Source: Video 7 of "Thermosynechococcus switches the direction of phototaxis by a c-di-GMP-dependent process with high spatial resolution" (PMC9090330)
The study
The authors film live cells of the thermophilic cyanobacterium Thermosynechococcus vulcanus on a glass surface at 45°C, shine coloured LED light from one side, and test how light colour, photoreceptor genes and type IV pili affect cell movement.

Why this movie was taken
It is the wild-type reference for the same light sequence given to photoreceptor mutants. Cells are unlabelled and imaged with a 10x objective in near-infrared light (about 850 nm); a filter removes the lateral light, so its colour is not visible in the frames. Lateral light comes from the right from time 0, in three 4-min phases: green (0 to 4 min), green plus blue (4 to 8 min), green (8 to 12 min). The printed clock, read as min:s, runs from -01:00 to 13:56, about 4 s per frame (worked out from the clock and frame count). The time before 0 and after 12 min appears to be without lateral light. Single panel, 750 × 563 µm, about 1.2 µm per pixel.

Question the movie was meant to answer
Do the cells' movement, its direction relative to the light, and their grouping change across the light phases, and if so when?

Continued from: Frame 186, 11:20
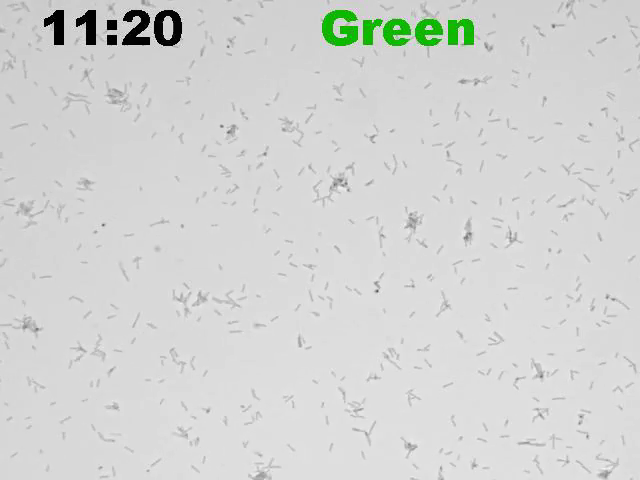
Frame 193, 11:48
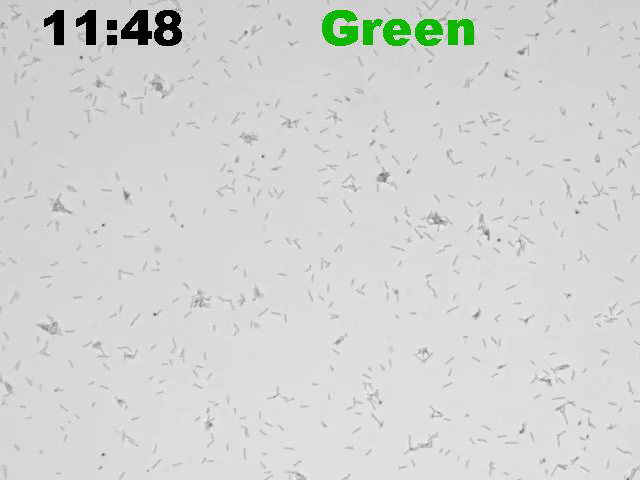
The cells keep steering toward the green light right up to the last seconds of this phase, with no sign of adaptation: the lightward drift is at its strongest of the movie. In 28 s many groups across the field advance roughly 20 to 50 µm while fixed dots hold still.

The former dense block speeds up from about 1.5 to more than 2 µm/s as its star shape tightens into a small dark clump by about 11:40, leaving loose rods behind. It gains on the middle group, which moves only about 30 µm. Shedding poorly coordinated cells may leave a core whose pilus pulls agree better, though the tightening could equally result from faster pulling.

The lightward neighbour opens into branches and narrows again. The loose string below the middle on the far side draws into clumps: its core barely shifts while its lightward members move ahead. Single groups can therefore tighten under green alone, by collision and pulling, so tightening in one group is not evidence for blue. Over the whole field, however, large groups hold about a fifth of the cell area, half of what they held just after blue ended, so a blue-dependent part of the cohesion remains likely.

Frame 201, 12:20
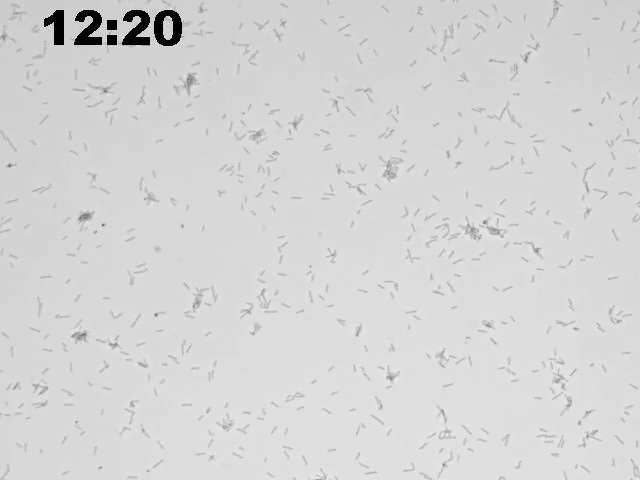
Turning off the green light at 12:00 makes the cells nearly stop. By 12:04 the typical step of a lone rod has halved, and by 12:12 about two thirds of lone rods do not measurably move between views, against fewer than a third in the light. Many singles hold the same place and angle from view to view. Pilus-driven pulling itself has probably dropped, rather than merely losing its direction; loss of light-driven energy or a light-down signal could do this, and neither is visible.

Lightward travel fades with it, halving within about 8 s and vanishing across the population by about 12:20 to 12:24. Two dense clusters near the far edge advance at roughly 2 µm/s until the light ends; one halts by about 12:08 and the other slows. The middle group slows from over 2 to below 1 µm/s, and the former dense block stops. The cluster near the far top corner still creeps lightward at about 1 µm/s, perhaps because many cells that still pull together outlast single ones.

The middle group reaches its lightward neighbour again by about 12:04 and stays close. The former block, compact at 11:48, has already splayed by 11:56, before the light goes off, so that loosening is no response to darkness.

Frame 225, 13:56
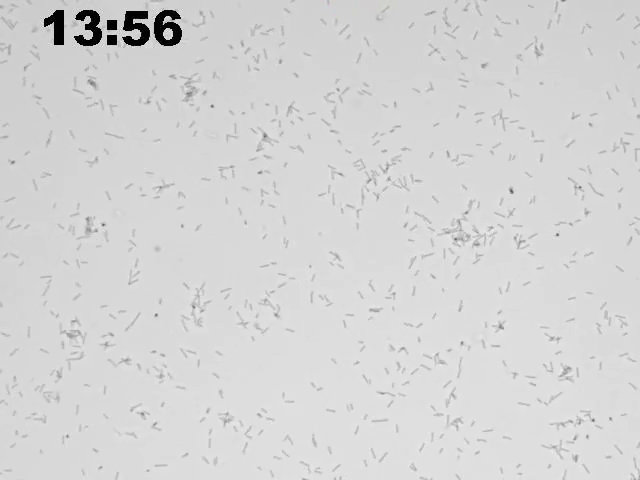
Without lateral light, the cells slowly regain movement but go nowhere as a population. For the first half minute of this interval most rods stay frozen as at 12:20; then more of them shift between views, and by 13:56 the immobile share of lone rods has fallen from about two thirds to about two fifths. Steps remain about half as long as before the first light. Pilus pulling therefore probably recovers gradually in the dark, though incompletely here. It has no shared side: the clusters that can be followed, including those near the far edge, the former dense block and the middle group, stay within roughly 10 to 20 µm of their starting places in mixed directions. At their earlier 1 to 2 µm/s they would have covered 100 µm or more, so directed travel needs ongoing light.

Groups also loosen. The middle group and its lightward neighbour open and blend into one sparse patch by about 12:52 to 13:08, and the former block splays out further; far-edge clusters loosen later. Probably undirected crawling spreads the members as movement returns, though reduced stickiness remains possible. Some tight knots persist. Dark dots become more common from about 13:24, perhaps cells tipping upright again as movement recovers.

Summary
*Thermosynechococcus* cells crawl on glass, probably by extending and retracting type IV pili; cells lacking the pilus motor PilB show no travel in the same study's movie. Light from one side biases which way they pull. They already moved without order before 00:00. Green light first flattened upright-looking cells and gathered rods into small groups within 20 s; lightward drift appeared by about 00:28 and then held, with groups moving at about 1 µm/s. After blue was added at 04:00, the drift fell to zero by about 04:48 and turned into retreat, clear by 05:48 and lasting to 08:00, while groups merged and packed. After blue was removed, retreat faded to zero by about 08:50, groups splayed open, and lightward drift was back by about 09:15, continuing to 12:00. With lateral light off, most cells nearly stopped within about 10 s, and movement then recovered slowly and without direction. Fixed dots exclude stage drift. Light therefore sets and reverses direction, and its loss also briefly suppresses movement itself. Cyclic di-GMP could carry the blue signal, but neither it nor the pili are visible here.

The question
Direction changes with every phase: toward green light (from about 00:28), away under green plus blue (from about 04:55 to 08:50, including the delay after blue ended), toward green again (from about 09:15), and none in darkness (after about 12:24). Grouping also changes. Large groups hold about 3% of cell area before light, 10 to 17% under the first green light, over a third late in the blue phase and just after it, and about a fifth late in the second green phase. Blue thus coincides with population-wide clumping that is only partly undone, although many cells stay single and some groups tighten under green alone. Movement is not constant: the steps of lone rods surge briefly at light-on and fall by more than half just after light-off. Individual cells were followed only between neighbouring frames, and some groups moved against the trend.

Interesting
1. Going dark stops the cells rather than only disorienting them: about two thirds of lone rods were immobile by 12:12, and movement partly recovered by 13:56. Yet cells moved freely before the first light. A drop in light, more than darkness itself, may pause pilus activity. The same stop and recovery appear in the study's wild-type on-off movie and in its ΔsesA mutant, so SesA is not needed. Fairly sure of the stop, not of its cause; test with partial dimming, labelled pili and longer darkness.

2. Steering took about 50 s to lose its sign after blue was added and also after it was removed, but only about 25 to 30 s to appear when green first came on. Changing an established sign may need a signal to build up or clear. In the ΔsesA movie cells keep going lightward through blue, and SesA is a blue-activated enzyme that makes cyclic di-GMP [PMC5871770], which supports that candidate. Moderately sure; test with repeated light steps and a cyclic di-GMP reporter.

3. Grouping seems to have two parts: a rapid rise at light-on, before steering, and slow compaction under blue. The first also occurs in ΔsesA, where the second is much weaker; under blue alone, wild-type cells compact without clear net travel, so retreat collisions are not required. Loosening and the return of lightward steering overlap in time after blue. Moderate confidence; test by scoring both in mutants lacking surface polysaccharide and at lower cell density. The dense block's 20 µm jump in 4 s and its return (06:48 to 07:08) suggest that clumps move by the sum of competing pulls.

